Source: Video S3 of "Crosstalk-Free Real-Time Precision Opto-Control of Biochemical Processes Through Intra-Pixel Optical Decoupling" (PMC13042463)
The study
The authors develop a laser-scanning confocal microscope that images a sample and, during the same scan, switches on a second "action" laser only at chosen pixels. Here each pixel's dwell time is split into three windows: t0 (3 µs, action laser allowed on, plus imaging), a settling gap (3 µs, no signal collected), and t2 (4 µs, imaging laser only).

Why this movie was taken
It tests the method on moving targets. Live MIA PaCa2 cells (human pancreatic cancer line) are stained with MitoTracker Red CMXRos, a mitochondrial dye, shown in greyscale, and kept at about 20% oxygen. A 488 nm laser scans the whole field for readout. Two cells were selected for treatment with a 532 nm action laser (about 450 µW), which fires only where the detected signal inside the selected regions exceeds a threshold; the other cells are not treated. Left panel (t2) and right panel (t0) show the same field in the two windows. Frame interval and scale are not given.

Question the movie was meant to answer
How does the MitoTracker signal, in its brightness and its distribution, behave over time in treated and untreated cells, and how do the t0 and t2 readouts compare?

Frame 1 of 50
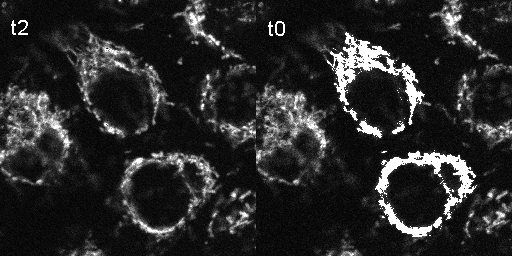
These pancreatic cancer cells carry tubular mitochondria whose inner membranes stay negative inside because the respiratory chain pumps protons out. That voltage draws in MitoTracker Red CMXRos, a cation whose chloromethyl group then binds protein thiols, so the signal reflects the potential at loading, but later loss is not a clean voltage reading. In other work, this dye also acts as a photosensitizer: excited in oxygen, it can generate reactive oxygen species that bleach it, depolarize mitochondria and permeabilize their membranes. The experiment probes whether 532 nm light aimed only at mitochondria in two cells does this while neighbours, receiving only readout light, are spared.

At this point the mitochondria look polarized enough to have retained dye, and no damage is evident. In t2, the upper treated cell holds fine filaments massed at one side of its dark, dye-free nucleus and thinning around the rest; the lower one packs its mitochondria into a ring around the nucleus. Untreated neighbours show comparable threads and grains. In t0 the treated networks saturate because the action laser excites the dye directly, so this marks where light lands, not extra dye. Nuclei stay mostly below threshold, so the dose follows the mitochondria. Any photodamage should therefore begin there.

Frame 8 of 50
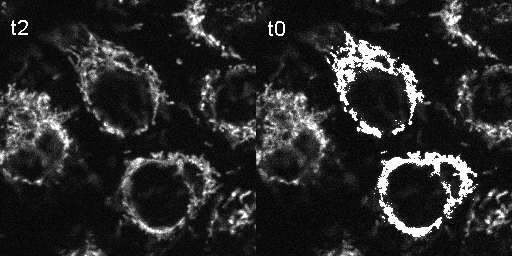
The treated mitochondria have taken several rounds of 532 nm light without losing their architecture. The upper cell keeps its threads on one side of the nucleus, the lower cell keeps its perinuclear ring, and neither shows clear rounding, swelling or collapse. Any oxidative damage is therefore either still being buffered, probably by mitochondrial antioxidants such as glutathione and peroxiredoxins, or has not yet changed mitochondrial shape.

The first hint of an effect is a slight dye loss. In t2 the treated networks look a little dimmer, and in t0 the saturated area in the upper cell's dense network has opened small gaps, as weaker stretches drop below threshold and stop triggering the laser. Photobleaching is the simplest cause, though small mitochondrial movements could also contribute; early depolarization cannot be separated from these. The treated nuclei stay dark, so there is no clear sign of large-scale dye release. Untreated neighbours hold their signal and shape, so the readout light alone has had little visible effect.

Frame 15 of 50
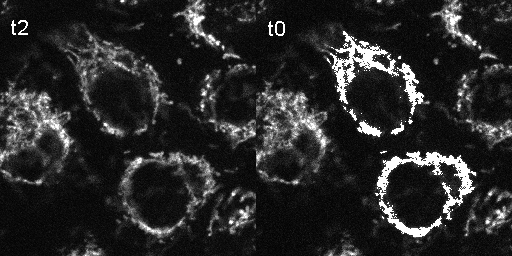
The treated mitochondria now lose MitoTracker signal faster than before, while the networks stay intact. In t2 both have dropped to about four fifths of their starting signal, yet the upper cell's filaments and the lower cell's perinuclear ring remain crisp, without obvious fragmentation or swelling. Photobleaching at a steady or falling dose should slow with time, so the quickening loss is a first hint that something is added to it, perhaps antioxidant defences running low and mitochondria starting to let dye go. The upper nucleus is consistent with this: it begins to rise slightly above its starting level. The lower nucleus has barely changed, so the evidence for release is still thin.

The dimming also feeds back on the dose: in t0 the triggered area thins and opens gaps, most clearly in the upper cell's dense network, so the faintest mitochondria begin to escape treatment.

Untreated neighbours stay about as bright, and their mitochondria still move: two short pieces near the end of the upper-right cell's strand come together into one rod, through fusion or overlap. This argues that the extra loss comes from 532 nm light rather than readout.

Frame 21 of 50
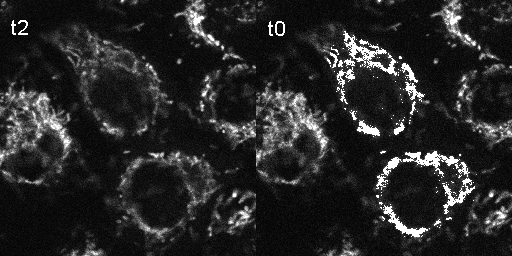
The treated mitochondria are now releasing dye as well as bleaching. In t2 their signal falls at its fastest, to a little under two thirds of the start, while both nuclei rise: above background the upper one is now nearly three times, and the lower one about twice, its first level. The untreated nucleus on the right does not change. Bleaching can only lower signal, so the nuclear gain means that dye, probably its unbound or newly freed fraction, is leaving depolarizing or leaky mitochondria and diffusing through nuclear pores. The loss also speeds up while the triggered area in t0 shrinks to broken pieces, which bleaching by itself would not do.

The loss is uneven from one stretch of mitochondria to the next. The upper cell's flank and the lower cell's side wall have faded, while rods at the upper cell's outer edge and the arc under the lower nucleus stay bright, as if mitochondria fail at different times. Overall arrangement is kept, with no clear collapse, so dye release precedes any gross shape change. Untreated neighbours stay bright, and the left one's mitochondria rearrange around its dark compartments, which supports local 532 nm damage over a field-wide effect.

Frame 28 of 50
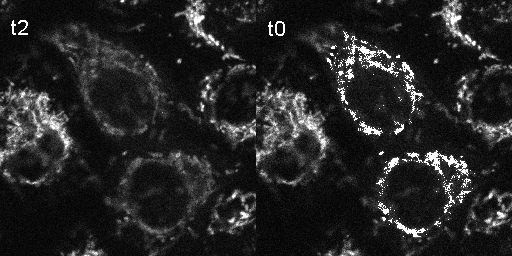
The treated mitochondria have spilled dye through both cells. In t2 the networks fall to about half their starting signal, while the nuclei and cytoplasm keep filling: above background the upper nucleus is between three and four times its first level, and the lower one is nearly three times. The lower rise is not just its central streak, because the nucleus away from the streak brightens too. The thin cytoplasm between the two cells also lifts out of the dark, reaching toward their edges. So the fading contrast is mitochondria dimming against a rising diffuse pool, as expected if they depolarize or their membranes leak; bleaching adds to it, and fine fragmentation could too.

Mitochondria in the upper cell's tapered tail do not trigger the laser and have become brighter, so the loss follows the targeted organelles rather than the whole cell. In t0 the solid bands break into speckle, about half the starting area, so the dose keeps falling. Both cells retain their outlines, with no blebbing or collapse. Untreated neighbours stay bright, and the lower-right one's mitochondria rearrange around a dark space, so movement continues there.

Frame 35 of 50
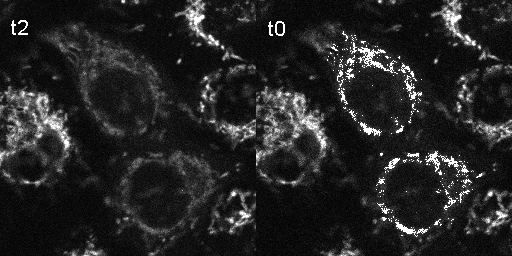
The treated mitochondria have passed their steep loss and now dim only slightly, settling between two fifths and half of their starting signal. Two things probably end the fall. Most dye that could leave has left, since what remains is likely the fraction bound to protein thiols, which in other work stays even after the voltage is lost (PMC11083894). And as dye goes, fewer pixels cross the threshold: in t0 the triggered area keeps thinning, most clearly in the lower cell's side cluster, while the densest stretches of both rims still fire.

The freed dye stays in the cells. In t2 the upper nucleus holds its raised level, and the lower nucleus still climbs a little, so release or redistribution is slowing rather than reversing. Isolated triggered pixels in the nuclei come and go; they are chance crossings over a raised background, and the even rise across the nucleus is the better evidence. The upper cell's unselected tail stays brighter than at the start.

Neither treated cell rounds or blebs. In untreated neighbours, bright mitochondria still rearrange, notably around the left cell's dark compartments and in the lower-right cell, so transport continues under readout light alone.

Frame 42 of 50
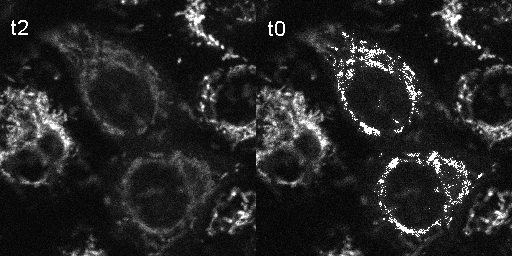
The treated mitochondria have reached a plateau while the lower nucleus still fills slightly. In t2 the perinuclear bands barely dim, and in t0 the same dense stretches of both rims keep firing while fainter pixels flicker around threshold; the lower cell's side cluster regains a continuous outer rim for a time, which is flicker rather than recovery. The upper nucleus has levelled off at about four times its starting signal above background, and the lower one nearly catches up, so the two cells end up with a similar diffuse pool. Dye still seeping from mitochondria, or spreading slowly through the cell, could supply this late gain.

The lower nucleus's central streak triggers the laser intermittently. Because it has been there from early on, it is more likely a fold of the nuclear envelope holding cytoplasm, or a structure that binds dye, than the leak itself; the leak shows as an even rise around it.

Untreated mitochondria stay bright and shift, most clearly around the dark spaces of the lower-right cell. The low contrast of the treated rims does not let me say whether their mitochondria have slowed. Neither treated cell rounds or blebs, so death is not evident.

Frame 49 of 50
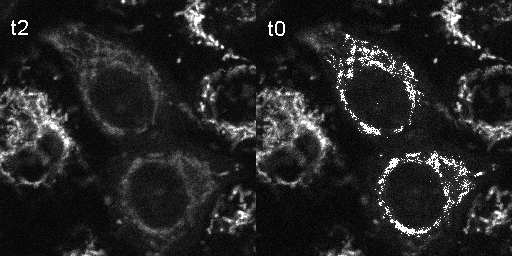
The treated mitochondria hold their plateau, and the diffuse dye around them has stopped rising. In t2 the perinuclear bands dim little if at all, and both nuclei stay evenly lit, close to four times their starting level above background. Release has therefore largely ended, but the dye has not been cleared or pulled back into the targeted mitochondria, which would be expected if they had regained their voltage. The upper nucleus's mottling and the lower nucleus's streak both fade, the streak to a faint spot, through bleaching, dye spreading or a small focus change, so the nuclei look smoother than before.

In t0 the dense rim stretches keep firing, and the lower cell's side cluster alternates between a connected rim and speckle, so those mitochondria sit near threshold and receive light intermittently. The upper cell's unselected tail is at its brightest, so mitochondria that escaped the laser may have kept or even taken up dye.

Untreated mitochondria stay bright and rearrange around the left cell's dark compartments. The movie therefore shows dye leaving the targeted mitochondria for the cytoplasm and nucleus of the same cells, with bleaching added. Loss of potential or membrane integrity is the likely cause but is not measured, and neither treated cell shows signs of death.

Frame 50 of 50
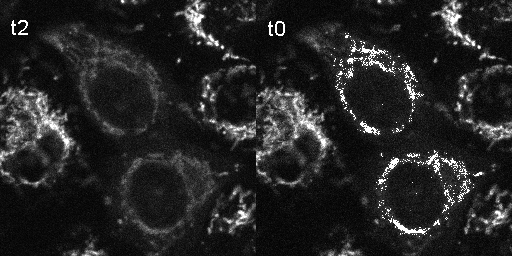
The treated mitochondria show no real change over this single frame step. In t2 the upper cell's perinuclear threads and the lower cell's ring keep their brightness and place, and both nuclei keep their raised, diffuse signal. The t0 differences, such as the regrouped speckle along both rims and single pixels inside the nuclei, are no larger than earlier flicker, so they mark places near threshold rather than movement or new dye release.

The densest stretches still trigger the 532 nm laser yet barely dim, so a falling dose cannot alone explain the plateau there. A protein-bound, slowly bleaching dye fraction probably remains after the mobile fraction has left.

The untreated mitochondria remain bright and sharply defined, and their nuclei have not filled, so the movie ends with both MitoTracker loss and MitoTracker spread restricted to the targeted cells. The spread makes depolarization or leakage likely in those mitochondria, but bound dye can outlast the voltage, so neither the surviving network nor its brightness shows whether they still respire. Neither treated cell rounds or blebs.

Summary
Polarized mitochondria in these pancreatic cancer cells take up MitoTracker Red CMXRos, and its chloromethyl group then binds protein thiols. The retained dye both selects the 532 nm target and absorbs that light, so the dose lands on the mitochondria. Times are in frames because no interval is given.

At frame 1 both treated cells hold crisp perinuclear networks around dark nuclei. Mitochondrial signal falls slowly at first (about 5-7% by frame 8), then fastest at about frames 15-25, and levels off from about frame 35 at 40-50% of the start. As it falls, the nuclei and cytoplasm of the same cells fill with diffuse signal: above background both nuclei rise to almost four times their first level, and they stay there. Dye therefore leaves the targeted mitochondria, most likely because they depolarize or leak after photosensitized oxidation; bleaching accounts for part of the loss. The residue is probably protein-bound dye, and the shrinking triggered area lowers the later dose.

Untreated neighbours stay bright, sharp and mobile, and the clearly visible untreated nucleus does not fill. In other work, laser-irradiated CMXRos triggers potential loss and later apoptosis (PMC6009383). Here neither treated cell rounds or blebs.

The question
The movie answers both parts. Brightness: MitoTracker signal in targeted mitochondria falls by 50-60%, while untreated mitochondria hold theirs to within several percent (t2, frames 1, 15, 28, 50). Distribution: in treated cells dye moves from mitochondria into the cytoplasm and nucleus, with a first hint at frame 15, clear in both nuclei by frame 21 and filling both cells by frame 28; untreated cells keep their pattern. Unresolved fragmentation could add to the lost filament contrast.

The t2 window shows this directly, without action light. In t0 untreated cells match t2 to within about 2%, but triggered mitochondria saturate, so t0 maps where light lands and hides their dimming. Its area shrinks to a little under 40% and flickers, reporting threshold crossing. Membrane potential and survival are not measured.

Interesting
1. The loss starts slowly and speeds up while the triggered area shrinks. Simple bleaching should be fastest at the start, as it is for the treated mCherry nucleus in the paper's normoxic companion movie. Antioxidants may hold damage back until mitochondria fail, or dye freed from self-quenching may mask early loss. Confidence is moderate that bleaching alone is not enough. A second, far-red potential dye, with and without antioxidant or a permeability-pore inhibitor, would test this.

2. Mitochondria in the upper cell's tapered tail never trigger the laser and brighten by about half or more, while targeted ones in the same cell lose about half. They may still be polarized and capture freed dye; diffuse cytoplasmic dye and a focus change are alternatives. Confidence is low to moderate. Z-stacks and an uncoupler added at the end would separate these.

3. The lower nucleus holds a central streak from early on, and the upper one becomes mottled, before both smooth out by frame 49. Dye binding nucleoli, or nuclear-envelope folds holding cytoplasm, could explain them. Confidence is low; a nucleolar marker and z-stacks would help.

